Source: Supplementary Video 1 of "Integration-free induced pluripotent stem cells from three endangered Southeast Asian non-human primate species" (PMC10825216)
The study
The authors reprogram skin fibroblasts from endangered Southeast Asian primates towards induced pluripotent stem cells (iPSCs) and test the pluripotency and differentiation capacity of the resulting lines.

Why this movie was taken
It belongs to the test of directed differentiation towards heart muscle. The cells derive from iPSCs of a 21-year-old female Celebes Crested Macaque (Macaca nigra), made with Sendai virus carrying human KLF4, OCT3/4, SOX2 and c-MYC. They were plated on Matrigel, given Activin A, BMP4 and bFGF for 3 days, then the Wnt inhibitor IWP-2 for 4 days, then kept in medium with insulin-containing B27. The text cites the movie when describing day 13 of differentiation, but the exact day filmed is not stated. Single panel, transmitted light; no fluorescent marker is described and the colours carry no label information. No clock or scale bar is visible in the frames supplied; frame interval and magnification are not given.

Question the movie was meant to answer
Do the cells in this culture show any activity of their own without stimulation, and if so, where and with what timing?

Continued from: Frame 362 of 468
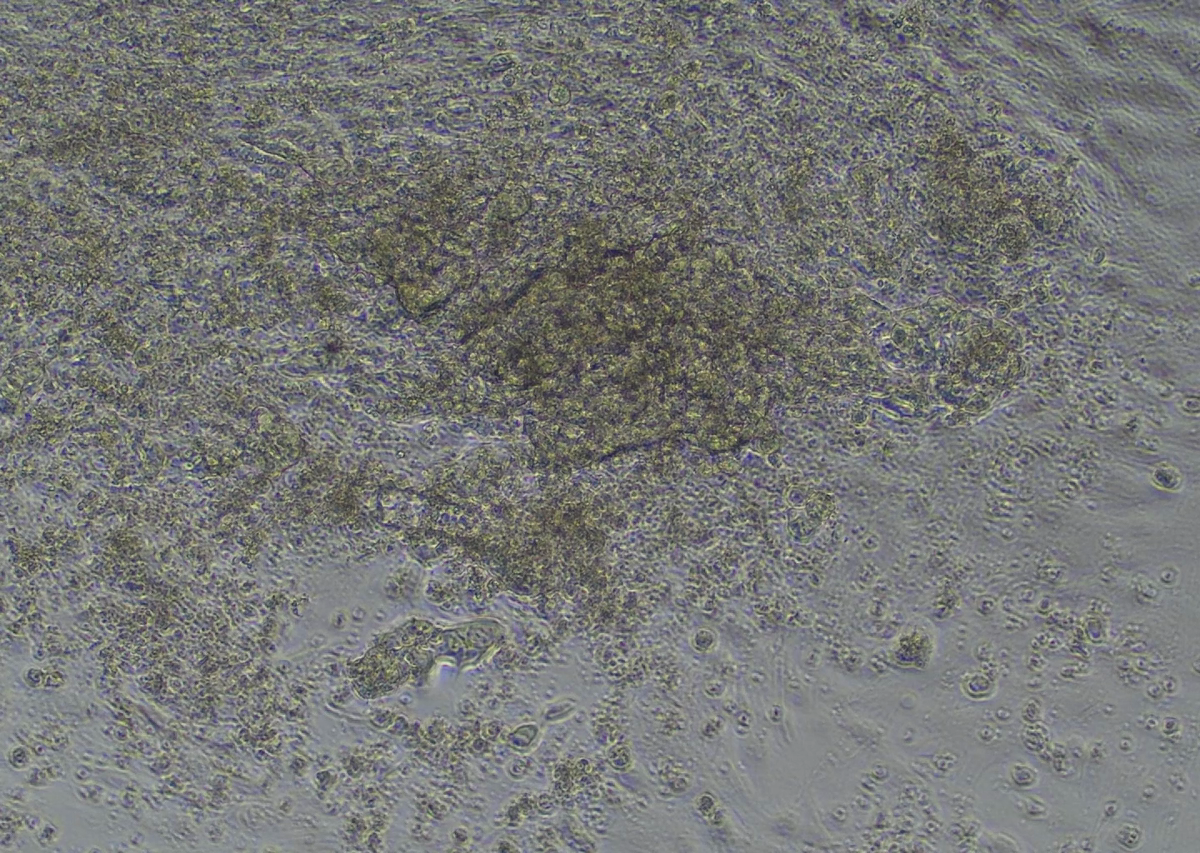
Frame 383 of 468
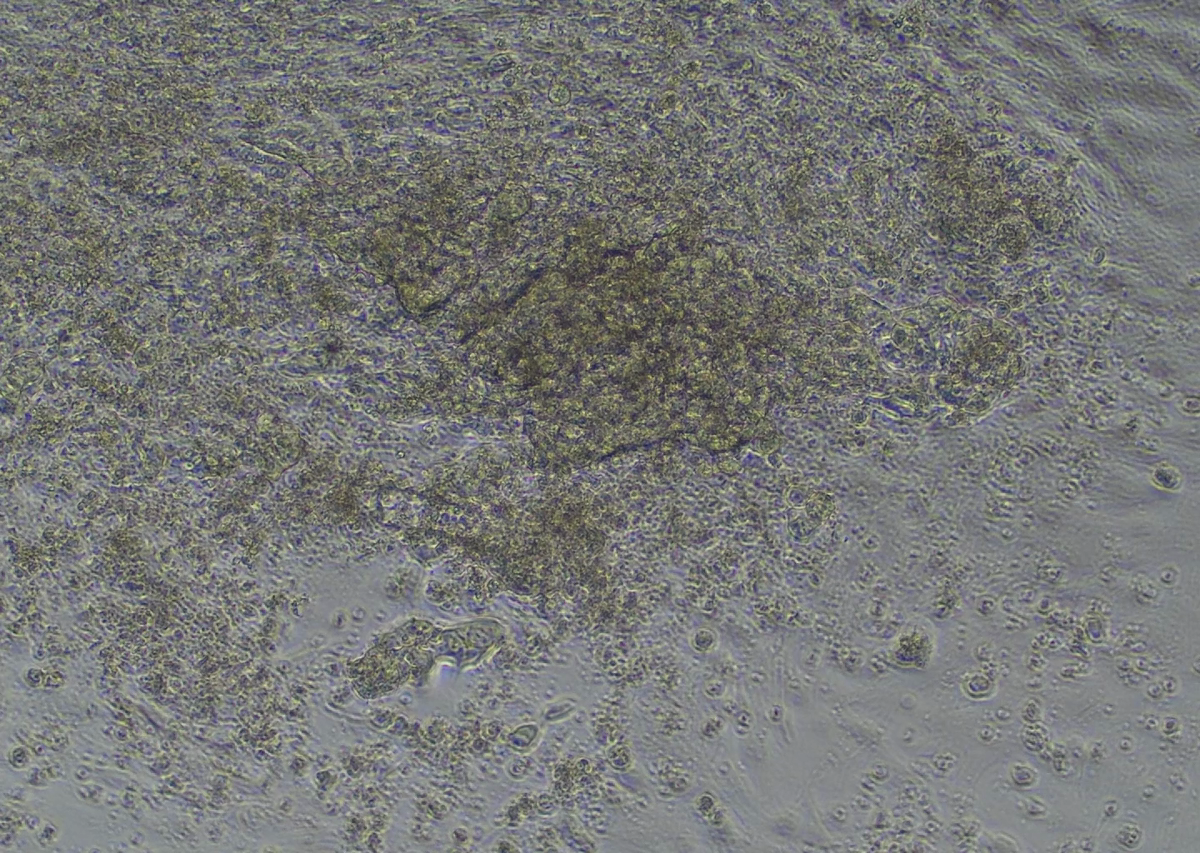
The aggregate stays relaxed, with no contraction visible through frame 383. Its upper folds, cell texture and the adjoining lobe's fold all keep their resting form, so this is electrical recovery and slow depolarisation, if the cells behave like other young cardiomyocytes, rather than shortening.

The last onset was 39 frames ago, and the tissue has rested for about 27 frames. That already exceeds the previous pause (about 23), so the 35-frame cycle has not repeated, but it sits within the range of 23-31 frames seen since the first, longer pause. A beat in the next few frames would still fit the typical cycle of about 40 frames, and nothing about this pause is unusual.

The tissue also shows no partial twitch, so nothing here suggests firing that failed to spread, although a firing too weak to deform it would be invisible without a calcium or voltage signal.

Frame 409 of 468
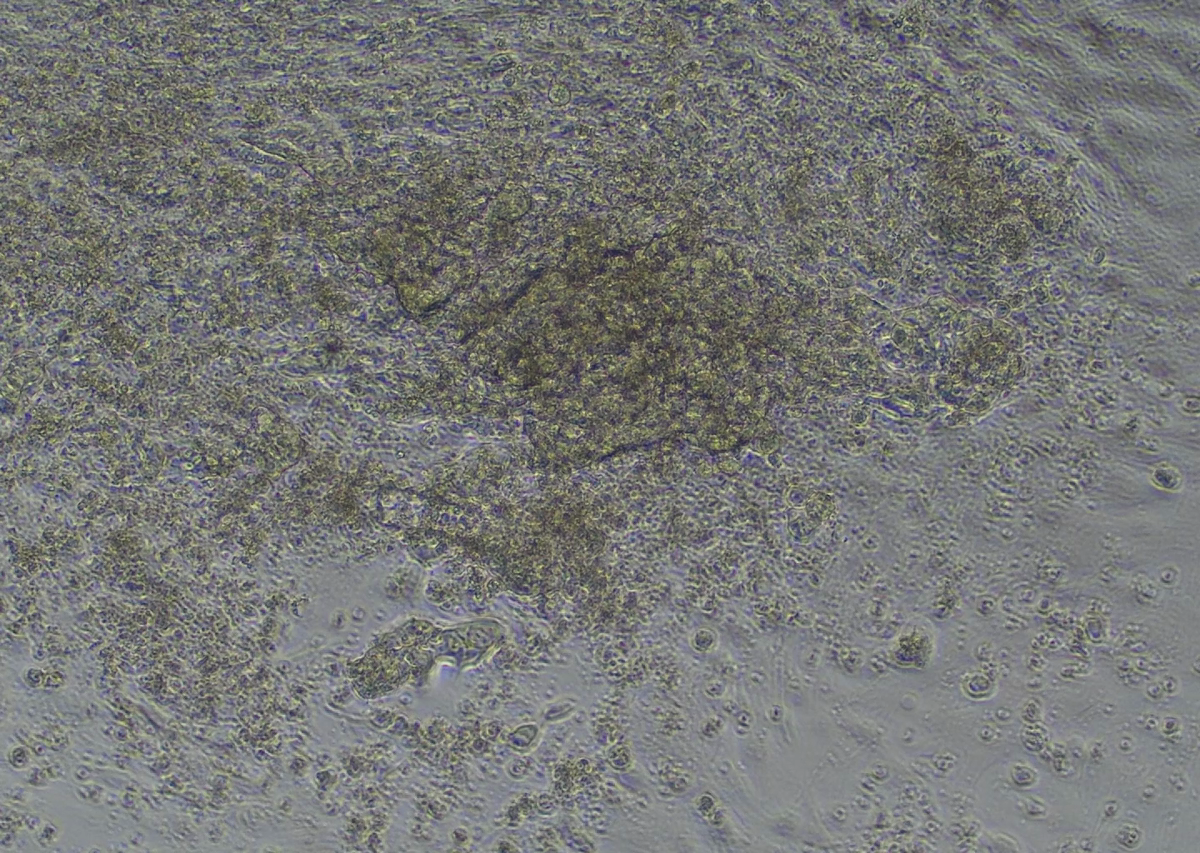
The aggregate fires again, completing a cycle of about 42 frames. It is at rest through frame 385 and begins to shorten at 386. By 387 its interior has darkened and its upper folds have drawn into a smoother arc, and at 392 it is still compact. It lets go from about 396, is near its resting shape by 399-400 and stays there through 409.

The onset interval compares with 35 frames before, and the preceding rest of about 30 frames with 23. Contraction lasts about 13 frames, like the other beats. The longer cycle therefore lies in the drift back to threshold and not in calcium removal.

The aggregate and the adjoining lobe move as far as in earlier beats, and the lobe's inner fold softens in the same way. Nothing suggests that fewer cells were recruited or that less calcium was released; each firing probably engages the same coupled mass. Cycles of 35-42 frames would put the next onset near frames 421-428.

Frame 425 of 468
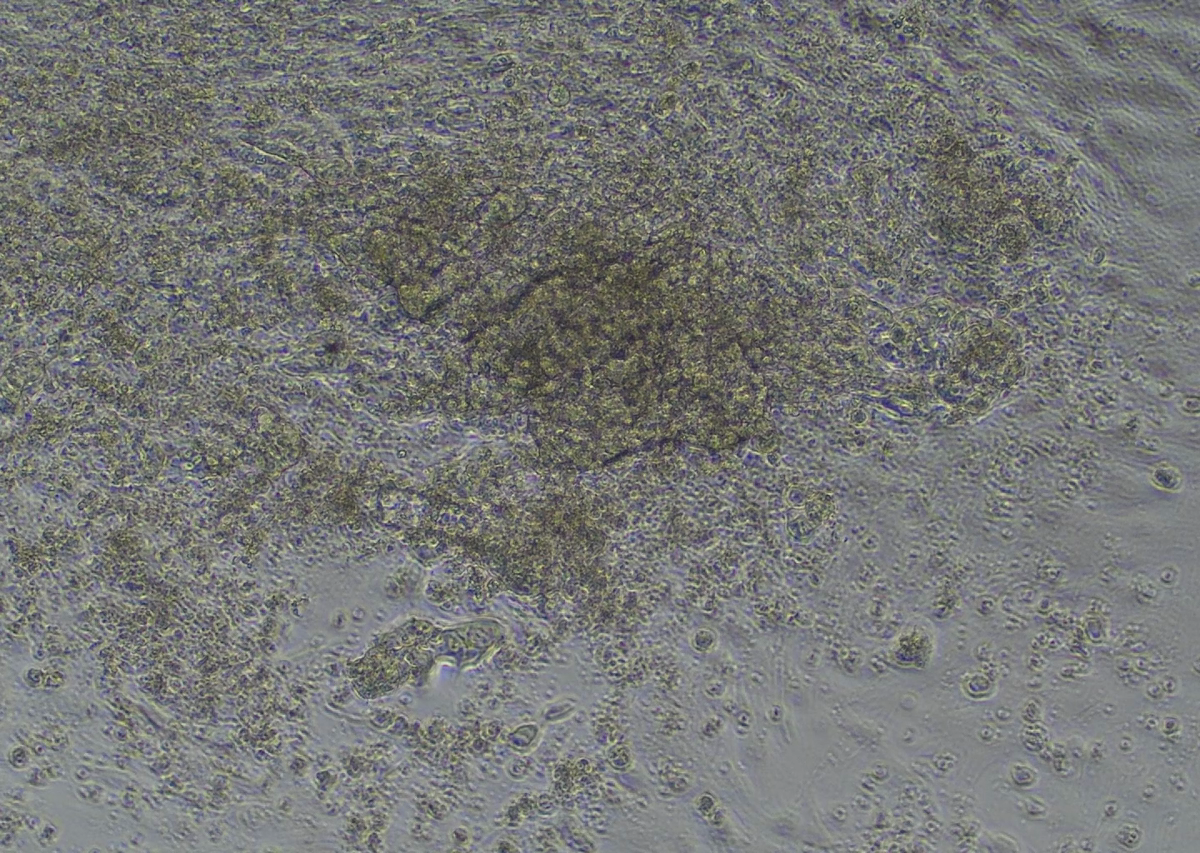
The aggregate fires a tenth time, sooner than predicted and after the shortest cycle so far. It rests through frame 415, begins to shorten at 416, and by 417 its interior has darkened and its upper folds have drawn into a smoother arc. It stays compact through 422, with the adjoining lobe's fold softened, and at 425 is still largely shortened, though loosening.

The onset interval is about 30 frames, against 42 before, and the rest of about 17 frames is the shortest between beats. Such a swing from one cycle to the next fits beat-to-beat variation in diastolic depolarisation, in spontaneous calcium release, or in which cells paced the tissue.

In other cardiomyocytes, early beats are often weak because channels and calcium stores have recovered less. This contraction moves the tissue as far as those that followed long rests, so recovery after 17 frames was probably sufficient for full shortening. It is starting to let go about a frame earlier than the previous beat did, a hint that a short rest may trim its duration.

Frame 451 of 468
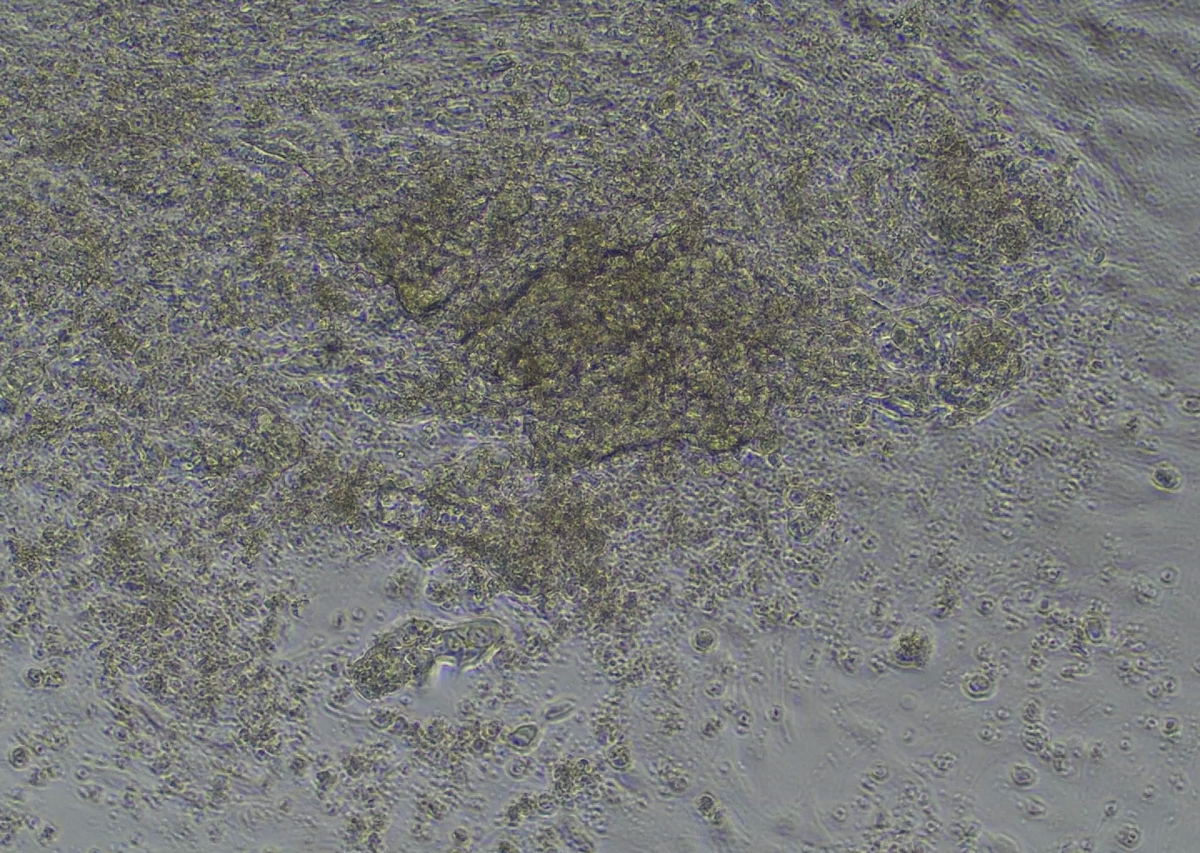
The aggregate finishes relaxing and then rests, so the unusually short preceding cycle does not start a run of rapid beats. Largely shortened at frame 425, it lets go within about four frames and is close to its resting shape by 429: the upper folds and the adjoining lobe's fold are distinct again and the interior has paled. No clear movement follows through 451, while the loose cells stay put.

This contraction lasted about 13 frames, but measured at half its excursion it is shorter by somewhat under one frame than the previous beat, which followed a rest of 30 frames. Across the earlier beats, contractions after short rests are likewise slightly briefer than those after long ones. In other cardiomyocytes a short rest trims the next action potential, so rate-dependent repolarisation may explain it; the effect is small and close to the frame interval.

The last onset was 35 frames ago, so the 30-frame interval has not repeated. The pause has reached about 22 frames, within the familiar range, and probably reflects calcium store recovery and slow depolarisation rather than failed firing.

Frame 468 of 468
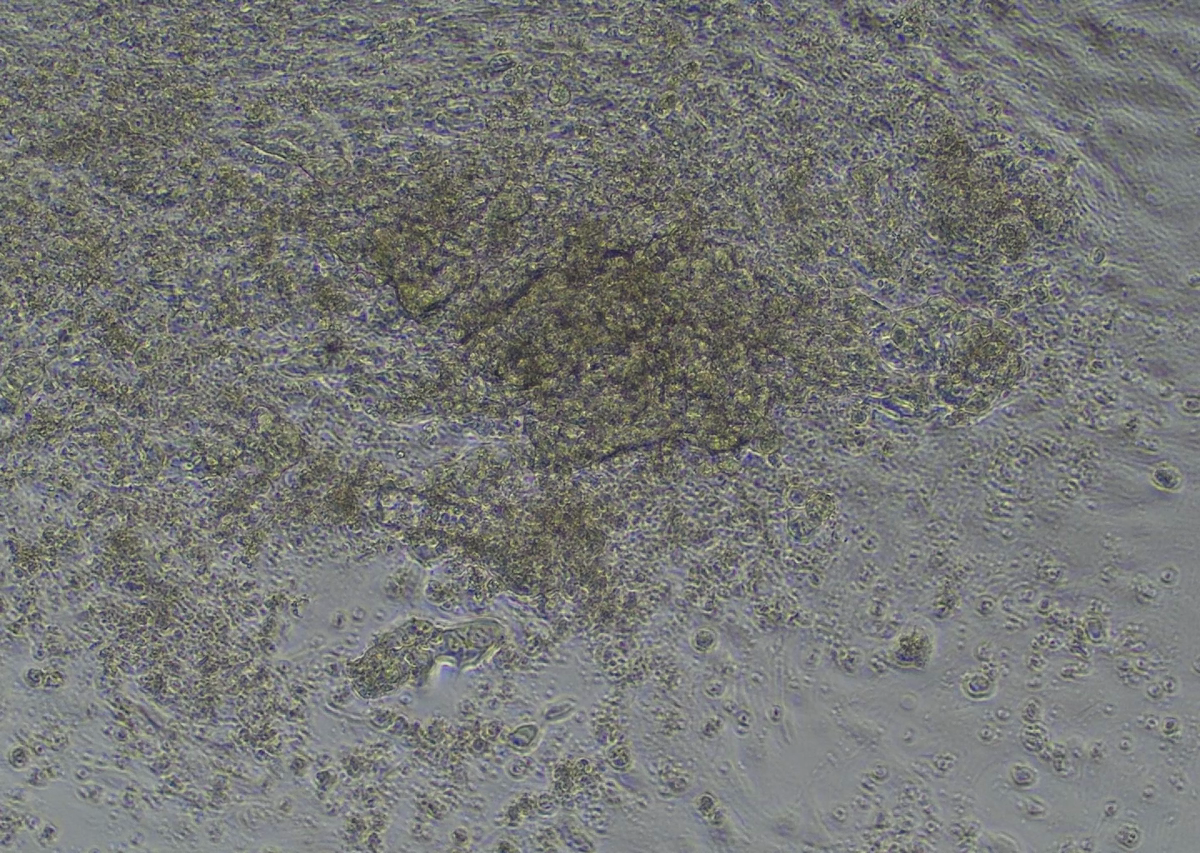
The aggregate fires once more and relaxes, so the last pause was a rest and not a failure. It is at rest through frame 456; at 457 its texture has smeared and darkened, and by 459 the upper folds form a tight arc and the adjoining lobe's fold has softened. It stays compact to 464, is halfway back at 465 and close to its resting shape by 467-468, while the loose cells stay put.

The onset interval is about 41 frames, after the short 30, and the excursion is the same as before. The contraction occupies only about 10 frames, against 12-14 in every other beat, but the tissue jumps forward in two single steps, at 460-461 and 464-465, where other beats take several frames. Missing video frames explain that better than faster calcium removal. The cycle length therefore probably wanders with diastolic depolarisation or with which cells pace the tissue, while the contraction varies little.

The movie shows eleven beats, all centred on this aggregate. Spontaneous, coordinated but uneven contraction strongly suggests immature heart muscle, though cardiac identity, calcium handling and pacemaker location would need markers or electrical recording.

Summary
The central aggregate behaves as a spontaneously excitable, mechanically coupled tissue. It rests for the first 43 frames, then shortens within two or three frames, holds that shape for about eight and lets go within four or five. It contracts eleven times, starting near frames 44, 104, 149, 188, 225, 265, 309, 344, 386, 416 and 457.

Each contraction takes about 12-14 frames and moves the tissue almost exactly as far as the others. The last takes about 10, but its motion jumps in a way that suggests missing video frames. Cycle length varies from 30 to 60 frames, averaging about 41: the first three cycles quicken (60, 45, 39), and later ones fluctuate between 30 and 44. In other young cardiomyocytes, weak inward-rectifier current (PMC7789971) and coupled membrane and calcium clocks (PMC13466060) drive spontaneous firing, gap junctions spread it, and calcium removal permits relaxation; these probably operate here. The resting shape at 144, 254, 362 and 468 closely matches frame 1, so the tissue recoils without visible remodelling.

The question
Yes. With no stimulation described, the culture contracts repeatedly, and the movie answers this clearly. Movement centres on the thick aggregate, whose upper part and flanks draw inward. It also reaches the adjoining lobe and the surrounding sheet at every beat, fading with distance, while the loose cells on the sparse substrate do not follow. Frames 43-44 show the first onset, 192 and 228 show full shortening, and 457-468 show the last cycle.

Timing is answered in frames only: eleven beats, spaced 30-60 frames apart, recurring but uneven. Without a frame interval, beats per minute cannot be given. All moving regions start within about one frame, so the pacemaker site cannot be located. Cardiac identity is strongly suggested by the protocol and the beating, but is not proved.

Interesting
First, contraction length and excursion stay nearly constant while rests range from about 17 to 47 frames. The variability therefore probably lies in pacemaking rather than in calcium release or removal. Beat-rate variability is known in human stem-cell-derived cardiomyocytes (PMC6773847). Contractions after short rests are also slightly briefer, by under one frame, which may be rate-dependent shortening of the action potential. I am confident of the first pattern and cautious about the second; calcium or voltage imaging, pacing at set rates, and HCN or SERCA inhibitors would test both.

Second, part of the aggregate's lower border moves outward at every beat, roughly half as far as the upper part moves inward, while the sheet above the upper border appears stretched. The aggregate may shorten along one axis and bulge along another, or neighbouring tissue may pull it. The displacement is clear, though the cause is uncertain; traction force microscopy and optical sections could separate these.

Third, the adjoining lobe darkens together with the aggregate at every beat, by roughly half as much, its inner fold fades, and the strip between the two appears to stretch. That leans toward a lobe that contracts too, but compression, tilt or defocus could mimic it. My confidence is low to moderate. Calcium imaging, cutting the connection, and troponin T staining would distinguish active from passive movement.

